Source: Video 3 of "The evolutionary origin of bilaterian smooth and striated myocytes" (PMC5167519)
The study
The authors examine the muscles of the gut and body of the marine annelid Platynereis dumerilii, comparing ultrastructure, gene expression, contraction speed and nervous control, to ask how muscle cell types evolved. In one part they film the gut of live juveniles with and without drugs that block secretion (including neurotransmitter release) or gap junctions.

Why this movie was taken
It is the control for the drug experiments. It shows a live 2-month-old juvenile, in lateral view, mounted in 3% low-melting-point agarose between a slide and a cover slip and imaged on a confocal microscope. Controls in these experiments received 1% DMSO; the caption says only "control". Left panel: transmitted light. Right panel: red fluorescence of FM-464FX, a vital membrane dye used to make the gut visible; it is not a muscle-specific or calcium marker. Both panels show the same animal. The frame interval, scale and anterior direction are not stated for this movie, and no clock or scale bar is printed.

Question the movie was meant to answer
Does the gut of a control juvenile move, and if so, where, in what pattern and how does this vary over time?

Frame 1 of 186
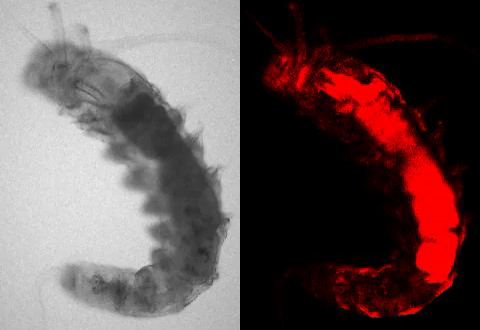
The gut of this young *Platynereis* is a muscular tube running the length of a segmented body. Antennae and cirri mark the head, with a paler pharynx behind it, while the tail curls round at the other end. An epithelium lines the tube, wrapped by circular and longitudinal visceral muscle. Other work from this study found striated myocytes in the foregut and smooth ones around the midgut and hindgut; by one month the midgut and hindgut muscle overlies a net of peptide-releasing neurons in the epithelium (PMC4307165). Circular fibres pinch the tube, and if neighbouring rings contract in sequence, the pinch travels as a wave, mixing and moving the contents. Such rhythm could come from enteric nerves, from the muscle itself with gap junctions spreading excitation, or from both. The drug experiments test these options, and this animal supplies the undrugged pattern.

At this moment the broad midgut is wide and filled with strong FM-464FX signal, so it looks relaxed. The front midgut is already narrowed, most of all just behind its densest, darkest stretch, probably by contracted circular muscle. Near the rear, just before the body bends, opposed notches indent both sides; they could be a contracted ring, a fixed boundary between gut regions or a septum. The gut beyond the bend is much dimmer, so its calibre is hard to judge. One frame cannot show movement; a contraction should shift or relax, whereas a fixed boundary should stay.

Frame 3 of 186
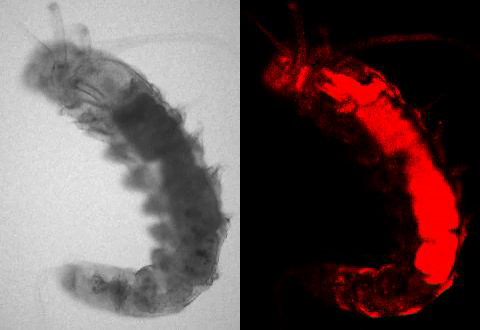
The gut is moving: the narrowing in the front midgut, just behind its densest, darkest stretch, shifts a little tailward over these three frames. Its headward end refills, so the rear of the dense stretch widens and ends in a square shoulder, while the inner edge just behind is drawn in and the front of the broad midgut narrows further. Transmitted light shows the same step in the gut outline, so this is a real change in calibre rather than altered dye signal. The head and parapodia barely shift, so the gut wall is probably contracting itself, most likely through circular smooth muscle, rather than being squeezed by the body wall.

Relaxation on the headward side with contraction behind is what the end of a short tailward wave would look like, but three frames cover too little of it to be sure. The neck overall is slightly less tight than at the start, so this is probably a contraction moving on and beginning to fade rather than one building up. The rear notches hold their place and depth, which fits a fixed boundary somewhat better, although a sustained contraction remains possible.

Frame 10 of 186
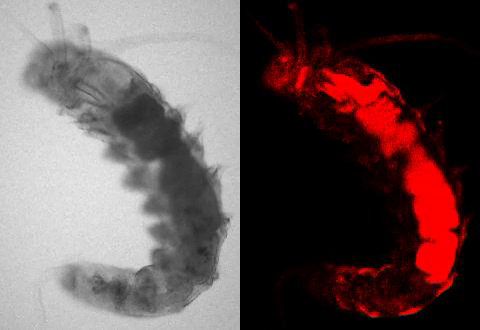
The front midgut holds its narrow neck almost unchanged for most of this interval, then contracts further in one abrupt step at the end. A second pinch appears within the dense stretch ahead of the neck, with both gut edges drawn in and a short bulge left between the two. The neck also tightens, now with its outer edge pulled inward. Transmitted light shows the dense stretch becoming notched too, while the head and parapodia stay put, so gut-wall muscle remains the likely actor. Involvement of both edges now favours circular contraction over simple sideways displacement.

The midgut just behind the neck widens slightly on its inner side, perhaps because contents are pushed backward. The new pinch lies headward of the old one, but a single step cannot distinguish forward spread from an independent second contraction. The rear notches remain fixed, so activity is confined to the front midgut so far, and the fixed-boundary reading gains support.

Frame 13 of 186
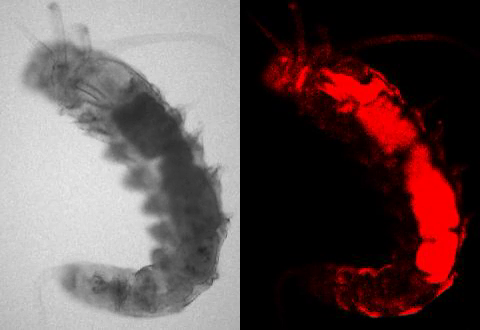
The front midgut sends its contraction tailward, relaxing ahead while it tightens behind. The pinch inside the dense stretch slides into the rear half of that stretch over the next two frames, most clearly on the inner edge, and leaves the headward part smooth and evenly filled. It then merges with the neck, which tightens to well under half its open width, and the midgut immediately tailward narrows into a short column. In transmitted light the inner edge shows the same sliding indentation, so gut calibre is changing, not just dye signal.

A pinch seen at intermediate positions, with refilling behind it, fits a short peristaltic wave in which neighbouring circular muscle rings are excited in turn. It counts against the forward spread I considered earlier. The quick relaxation also shows that the headward pinch was a transient contraction, unlike the rear notches, which remain unchanged. The wave has not reached the rear midgut.

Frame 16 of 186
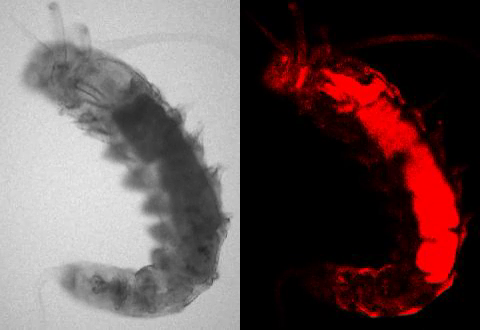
The front midgut is relaxing its neck. Over three frames the narrow column behind the dense stretch fills out and the gap at the neck closes, mostly from the outer edge, so the two dye-filled stretches join again. In transmitted light the outer-edge notch smooths away too. The circular muscle there is probably lengthening as contents press back in. A notch persists on the inner edge, so the neck is not fully open, perhaps because some tone remains or the wall is folded there.

No new pinch forms farther tailward as the neck opens, and the midgut behind it stays broad and smooth. The tailward wave therefore ended just behind the neck. A slight step on the outer edge of the dense stretch is too small to call a new contraction. The rear notches do not change.

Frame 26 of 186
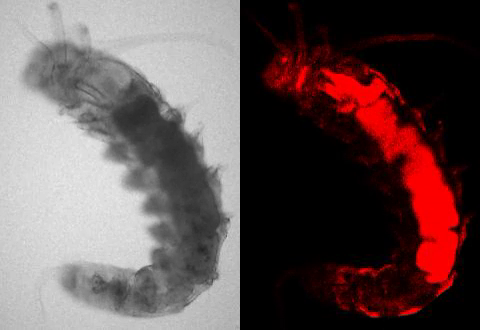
The broad midgut joins in with a contraction wave of its own, and it runs headward. Both edges draw in abruptly just ahead of the rear notches, and over about six frames the indentation moves steadily toward the head, fading before it reaches the middle of the broad midgut. The wall behind it refills as it passes. Circular muscle rings are probably excited in turn from a starting place near the rear notches. This wave would push contents toward the head, against the direction of the earlier one, so the gut can probably churn food between its two ends.

The front midgut meanwhile contracts at both of its earlier sites. The neck re-tightens early in the interval, its outer edge cutting in to meet the persistent inner notch, then opens on the outer side while a new outer-edge pinch forms headward, within the dense stretch. Transmitted light shows that stretch newly notched. The new pinch arises while the rear wave is still far from it, so it is probably an independent start rather than that wave arriving. The rear notches stay put.

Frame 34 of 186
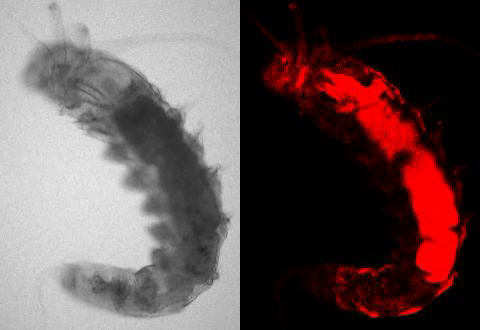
The front midgut sends its contraction tailward again, through intermediate positions. The outer-edge pinch in the dense stretch becomes shallower and slides back over several frames, and the wall it leaves behind fills out. It merges with the neck, which then tightens over the last few frames as the inner notch deepens, leaving only a narrow bridge between the two dye-filled stretches. In transmitted light the dense stretch loses its outer notch.

Early in the interval a second outer-edge dent appears headward of the first, close to the front end of the dense stretch. The contraction therefore seems to spread both ways from one starting site, although its longer and stronger arm runs tailward. A moving pinch with relaxation behind it fits a short peristaltic wave better than two independent contractions. Neighbouring circular muscle rings are probably being excited in turn, though the movie cannot say whether by nerves or by gap junctions.

The wave has not passed the neck: the midgut behind stays broad, and the rear notches remain fixed.

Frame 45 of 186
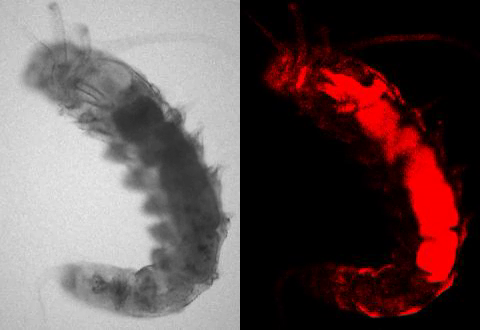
The front midgut runs through another contraction cycle and starts the next one, so its activity now looks rhythmic. An outer-edge pinch forms in the dense stretch while the outer side of the neck opens somewhat. Over about six frames this pinch becomes shallower and slides back along the dense stretch to the neck, which then tightens again. A dent also appears briefly headward of the starting site. By the end the dense stretch contracts abruptly and more deeply, with both edges drawn in and a small bulge trapped ahead of the still-narrow neck. In transmitted light it splits into two dark blocks, confirming a real change in calibre.

The cycle again starts at one site in the dense stretch and travels tailward through intermediate positions, so short waves from a common start look like the usual pattern here. The starting site contracts again almost as soon as the wave reaches the neck, so successive waves nearly overlap and probably churn the contents between them as much as propel them. Pinches return at irregular intervals and vary in depth, suggesting a variable local pacemaker, nervous or muscular. The broad midgut behind the neck and the rear notches stay unchanged.

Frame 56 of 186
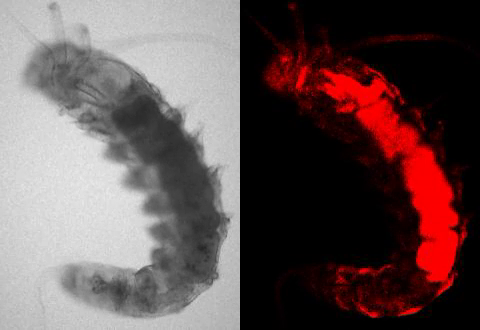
The front midgut reverses direction for one cycle, and a new headward wave starts in the broad midgut. The deep pinch in the dense stretch relaxes over a few frames as a dent passes to its headward side, leaving the stretch evenly filled. The neck then tightens, and from there an indentation runs toward the head, moving along the inner edge of the dense stretch while an outer-edge pinch appears at the usual starting site and then nearer the front end. Transmitted light shows the same inner-edge movement. Circular muscle can therefore carry contraction either way along this stretch, which fits excitable, coupled rings better than wiring that allows only one direction, although nerves could produce the same.

Behind the neck, both edges of the broad midgut draw in just ahead of the rear notches in the last three frames, and the deepest point has already moved a little toward the head. This repeats the start and direction of the earlier headward wave, so the region beside the rear notches probably acts as a second starting site. Smaller indentations farther headward give the edges a scalloped look, perhaps because the wall folds as the muscle shortens. The rear notches themselves do not move.

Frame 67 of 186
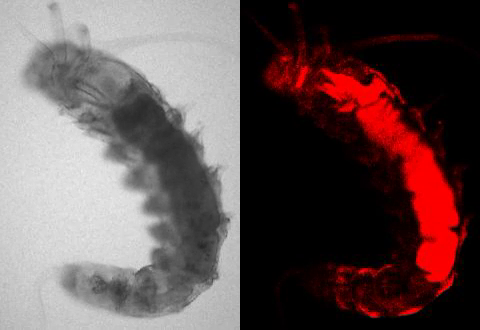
The headward wave in the broad midgut runs on for about five more frames before fading, while the front midgut starts two further contractions. The indentation that began beside the rear notches moves steadily toward the head on both edges, and the wall behind it smooths out. It fades around the middle of the broad midgut, so it does not reach the neck. Like the first such wave, it covers roughly the rear half of that stretch, which suggests that excitation regularly fails there or becomes too weak to indent the wall.

In the front midgut, the headward pinch carried over from the last interval relaxes. The rear part of the dense stretch then draws in on both edges and eases almost in place, so this contraction stays local. A new pinch forms at the usual starting site a few frames later and slides tailward, still part-way to the neck at the end. Transmitted light shows the inner edge moving with it. Closely spaced contractions fit circular muscle driven by a local rhythm, though the movie cannot separate a nervous pacemaker from a muscular one. The inner notch at the neck and the rear notches hold their places.

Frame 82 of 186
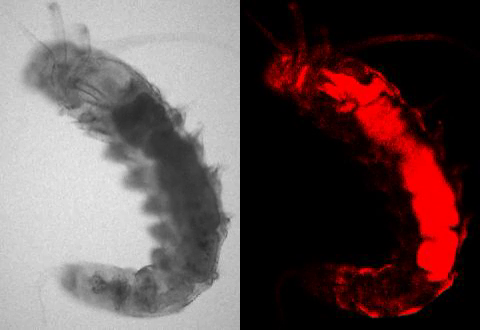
The front midgut now sends a contraction tailward through successive positions, the clearest travelling wave so far. The previous pinch first reaches the neck, which tightens early in the interval and reopens within two or three frames. After a pause in which the dense stretch stays broad, both its edges pinch in abruptly, leaving a bulge ahead of the neck. The pinch then moves back over several frames, shortening the bulge, while the wall ahead refills. By the end it has merged with the neck as a narrow column. Transmitted light shows the notch in the dense stretch too. A fainter dent moves the other way, toward the front end, so the contraction again spreads from its starting site in both directions.

Neighbouring circular muscle rings probably contract in turn and relax behind the wave. As the column forms, the front of the broad midgut widens slightly on its inner side, which suggests that contents are pushed tailward through the neck. The movie cannot tell nerves from gap junctions.

The wave has reached no farther than the neck: the midgut behind stays broad, with only shallow inner-edge indentations, and the rear notches remain fixed.

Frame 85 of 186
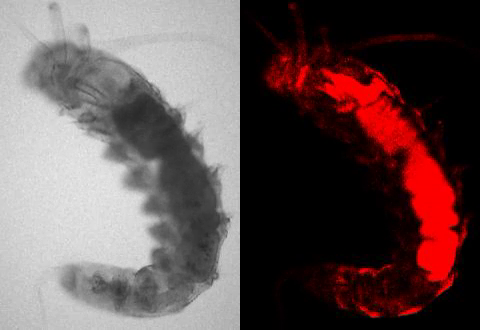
The front midgut relaxes behind its latest wave as the contraction moves slightly farther tailward. The narrow column refills from its headward end until the dense stretch is broad right up to the neck, and only a short, sharp constriction remains there. In transmitted light the dense stretch likewise becomes longer and smooth-edged. Circular muscle ahead of the neck has probably relaxed, letting contents fill that segment again.

Just behind the neck, the midgut's outer edge draws inward and its front end tapers, so the wave reaches a little way into the broad midgut. At the very end a separate contraction appears far behind it: both edges indent just ahead of the unchanged rear notches, with no pinch crossing the gap. This is where the two earlier headward waves began, so it is probably a third start at the same site rather than the front wave continuing. The two regions seem to have their own pacemaking sites, and here both are active at once.

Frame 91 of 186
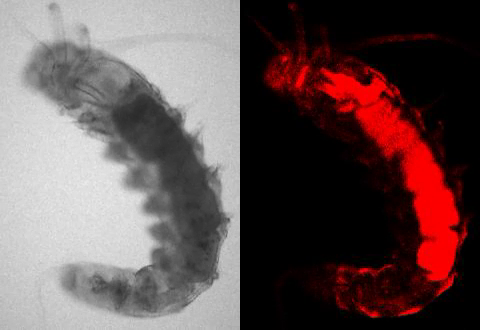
Two waves now approach each other: the front midgut finishes its tailward one while the broad midgut carries another headward. The front contraction moves a short way past the neck, drawing in the outer edge of the broad midgut's front end, and then opens within two or three frames. The dense stretch joins the midgut behind it through a wide passage, and transmitted light shows the outer edge becoming smooth there. The circular muscle has probably lengthened while contents spread back through the neck. The inner notch survives this opening, though it is shallower than early in the movie, so it may combine a lasting fold with muscle tone.

Meanwhile the indentation that began beside the rear notches moves steadily toward the head on both edges and reaches the middle of the broad midgut by the end, the wall behind it refilling. This is the third headward wave, so it is a recurring behaviour of this region. It is still travelling at about the place where the first two faded. The front wave has already gone, so the two do not visibly collide. The dense stretch is at rest, but the gut as a whole is not.

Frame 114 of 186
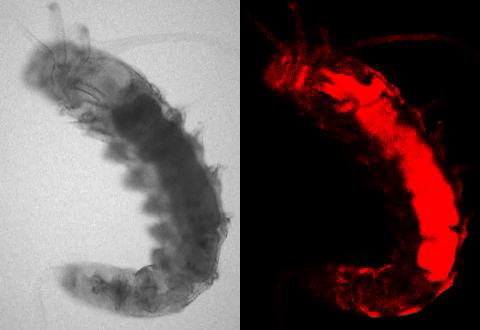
The headward wave crosses the whole broad midgut and closes on the neck, the longest run of any contraction so far. Its outer-edge hollow, with a bulge on its headward side, moves forward over about ten frames; the neck then narrows sharply, by about a third of its open width, and reopens within two or three frames. From beside the rear notches to the neck the trip took about 15 frames. Circular muscle rings along the entire broad midgut can therefore pass contraction toward the head, which would return contents to the front midgut.

Just as the neck tightens, the dense stretch pinches at its usual starting site. The headward wave may have triggered this new contraction, but one coincidence cannot show that. The new pinch slides tailward to the neck over about six frames, with a weaker dent moving headward, while a brief, nearly stationary contraction indents the midgut just behind the neck. Near the end the starting site pinches again, on both edges, and transmitted light shows the same notch. The two directions thus alternate through the same neck, probably mixing more than transporting. The inner notch and rear notches persist.

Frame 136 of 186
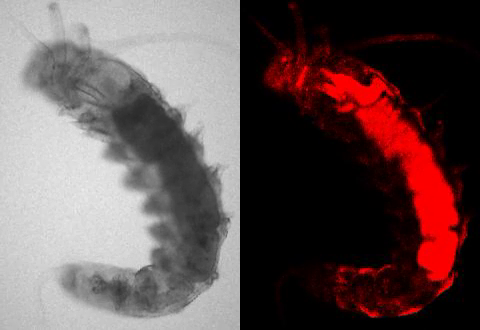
The broad midgut sends one more wave headward, and then the whole visible gut rests. The headward pinch in the dense stretch relaxes within two or three frames without travelling to the neck, so this contraction stays local. Almost at once both edges indent just ahead of the rear notches, and over about six frames the indentation moves toward the head and fades near the middle of the broad midgut. Transmitted light shows the inner edge moving with it. This is the fourth headward wave from the same place. The starts are 31 to 35 frames apart, far more regular than those in the front midgut, which suggests that a slow, steady pacemaker drives this region separately.

For the second half of the interval neither region shows a pinch. The dense stretch is full, the neck is as open as it has been, and the edges vary only within the imaging noise. Rest in both regions together could mean a shared signal that lowers excitability, or simply that both pacemakers are between beats. The inner notch at the neck and the rear notches remain.

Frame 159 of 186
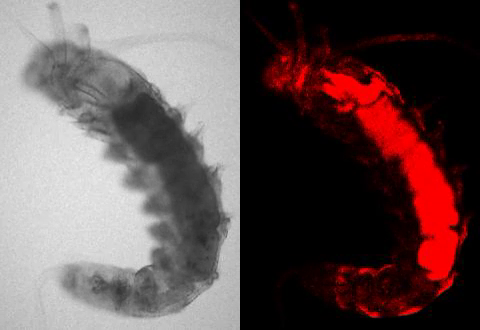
The front midgut ends its rest with one full tailward wave and then falls quiet again. After a few still frames the dense stretch pinches abruptly at its usual starting site, on both edges and about as deeply as most of the earlier pinches there. The pinch then slides back over about six frames to the neck while the wall ahead fills out, and a weaker dent moves toward the front end. Transmitted light shows the inner edge moving in step. The sequence and starting strength are therefore intact; only the closing of the neck is weaker, since it narrows by about a quarter before reopening. Circular muscle is probably still excited in turn, but fewer cells may be recruited at the neck.

As the wave ends, a shallow inner-edge indentation a little behind the neck deepens briefly and then stays slightly drawn in, probably sustained tone or a fold. In the last several frames no pinch appears in either region, and the neck stays open. The broad midgut sends no headward wave, although its earlier spacing would have brought one near the middle of this interval. The rear notches remain fixed.

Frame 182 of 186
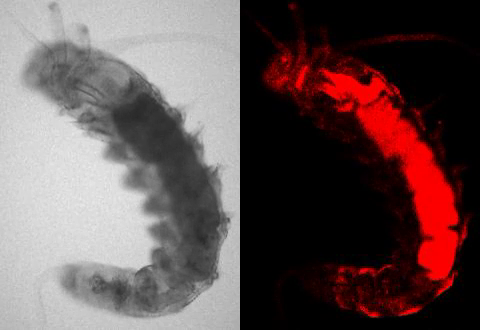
The gut is at rest: neither the front nor the broad midgut shows a contraction in this interval. The dense stretch stays full, the neck stays as open as at any time in the movie, and both edges vary only within the imaging noise. The shallow scallops on the outer edge and the inner notch are still visible but do not move or deepen, so they are probably folds of the resting wall rather than weak waves. Transmitted light is equally still.

The rest already lasts longer than earlier pauses between front-midgut pinches were filled with activity elsewhere, because now the rear starting site is silent too. Both pacemaking sites have therefore stopped or fallen below the level that moves the wall. This could be a normal quiet phase of the juvenile gut, a shared nervous or hormonal signal, or the effects of mounting and imaging; the movie cannot distinguish them. The slight inner-edge indentation behind the neck persists, and the rear notches remain in place, as expected of a fixed boundary.

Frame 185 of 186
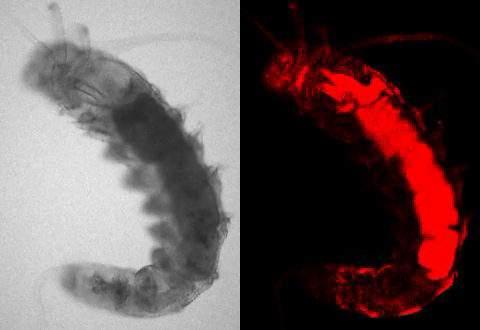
The gut does not visibly change in these last frames: the dense stretch stays full, the neck stays open, and no pinch forms or moves in either region. The small dent on the outer edge of the dense stretch varies only slightly and nothing follows it at the neck, so it is not a wave. The circular muscle is probably still relaxed and the movie ends within the resting phase. Whether the rhythm would restart cannot be known from here. The rear notches and the inner notch at the neck, still present with the muscle at rest, are most likely folds or regional boundaries.

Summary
The gut of this juvenile is a muscular tube. Circular muscle, reported as smooth around the midgut in the same study, probably pinches it, while relaxation lets contents refill each segment. Only frame numbers are available for timing. Two regions contract, mostly in opposite directions. In the front midgut, pinches start at one site in the dense stretch and run tailward to the neck in six to ten frames (frames 10–14, 25–35, 36–43, 64–70, 76–87, 102–109, 141–149), often with a weaker arm running headward. A few stay local (60–62, 113–115), and one contraction runs headward from the neck (50–56). In the broad midgut, waves start just ahead of the rear notches and run headward, at frames 19, 54, 85 and 116. Three fade near its middle; the third crosses the whole stretch and closes on the neck at frames 100–101, just before a new front pinch. Opposed waves would push contents both ways, so the gut probably mixes as much as it transports. The gut rests at 123–140 and again from about 150 to the end.

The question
Yes, this control gut moves, and the movie shows that clearly: its calibre changes in both dye and transmitted light while head and parapodia barely shift. The pattern is largely answered. Front waves run mainly tailward at irregular intervals of roughly 8 to 30 frames; rear waves run headward every 31 to 35 frames. Activity is dense until about frame 116, then sparse, with one wave at 141–149 and rest for the last 35 frames. Front pinches stay about as deep to the end, but the neck closes less tightly (about 64% narrowing at frame 13, 24% at 148) and rests wider. Rate and speed in real units cannot be given without a frame interval and scale, and the dim hindgut cannot be judged. One control cannot separate nervous from muscular drive.

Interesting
1. The two regions send waves in opposite directions. Each may have its own pacemaking site. Starting places and directions are fairly certain; the pacemakers are a guess. In the Brefeldin-A-treated sibling filmed in the same study, waves along the rear part of the dark gut also run headward and recur without a long rest, so headward waves are not peculiar to this animal. Calcium imaging of muscle, with secretion or gap junctions blocked, would test what sets the direction.

2. Both regions fall silent together late in the movie, and the rear wave expected near frame 147 is missing. A shared nervous or hormonal signal could lower excitability; myoinhibitory peptide, for example, raises gut peristalsis in *Platynereis* postlarvae (PMC4307165). Mounting and imaging could also tire the muscle. The silence is certain, its cause open. Longer recordings at different light doses, in fed and starved animals, would help.

3. The front starting site pinches just after the one rear wave that reaches the neck (frames 100–103). The rear wave may trigger or reset the front rhythm. Confidence is low because it happens once. More recordings, or local stimulation beside the rear notches, could test whether the regions are coupled.

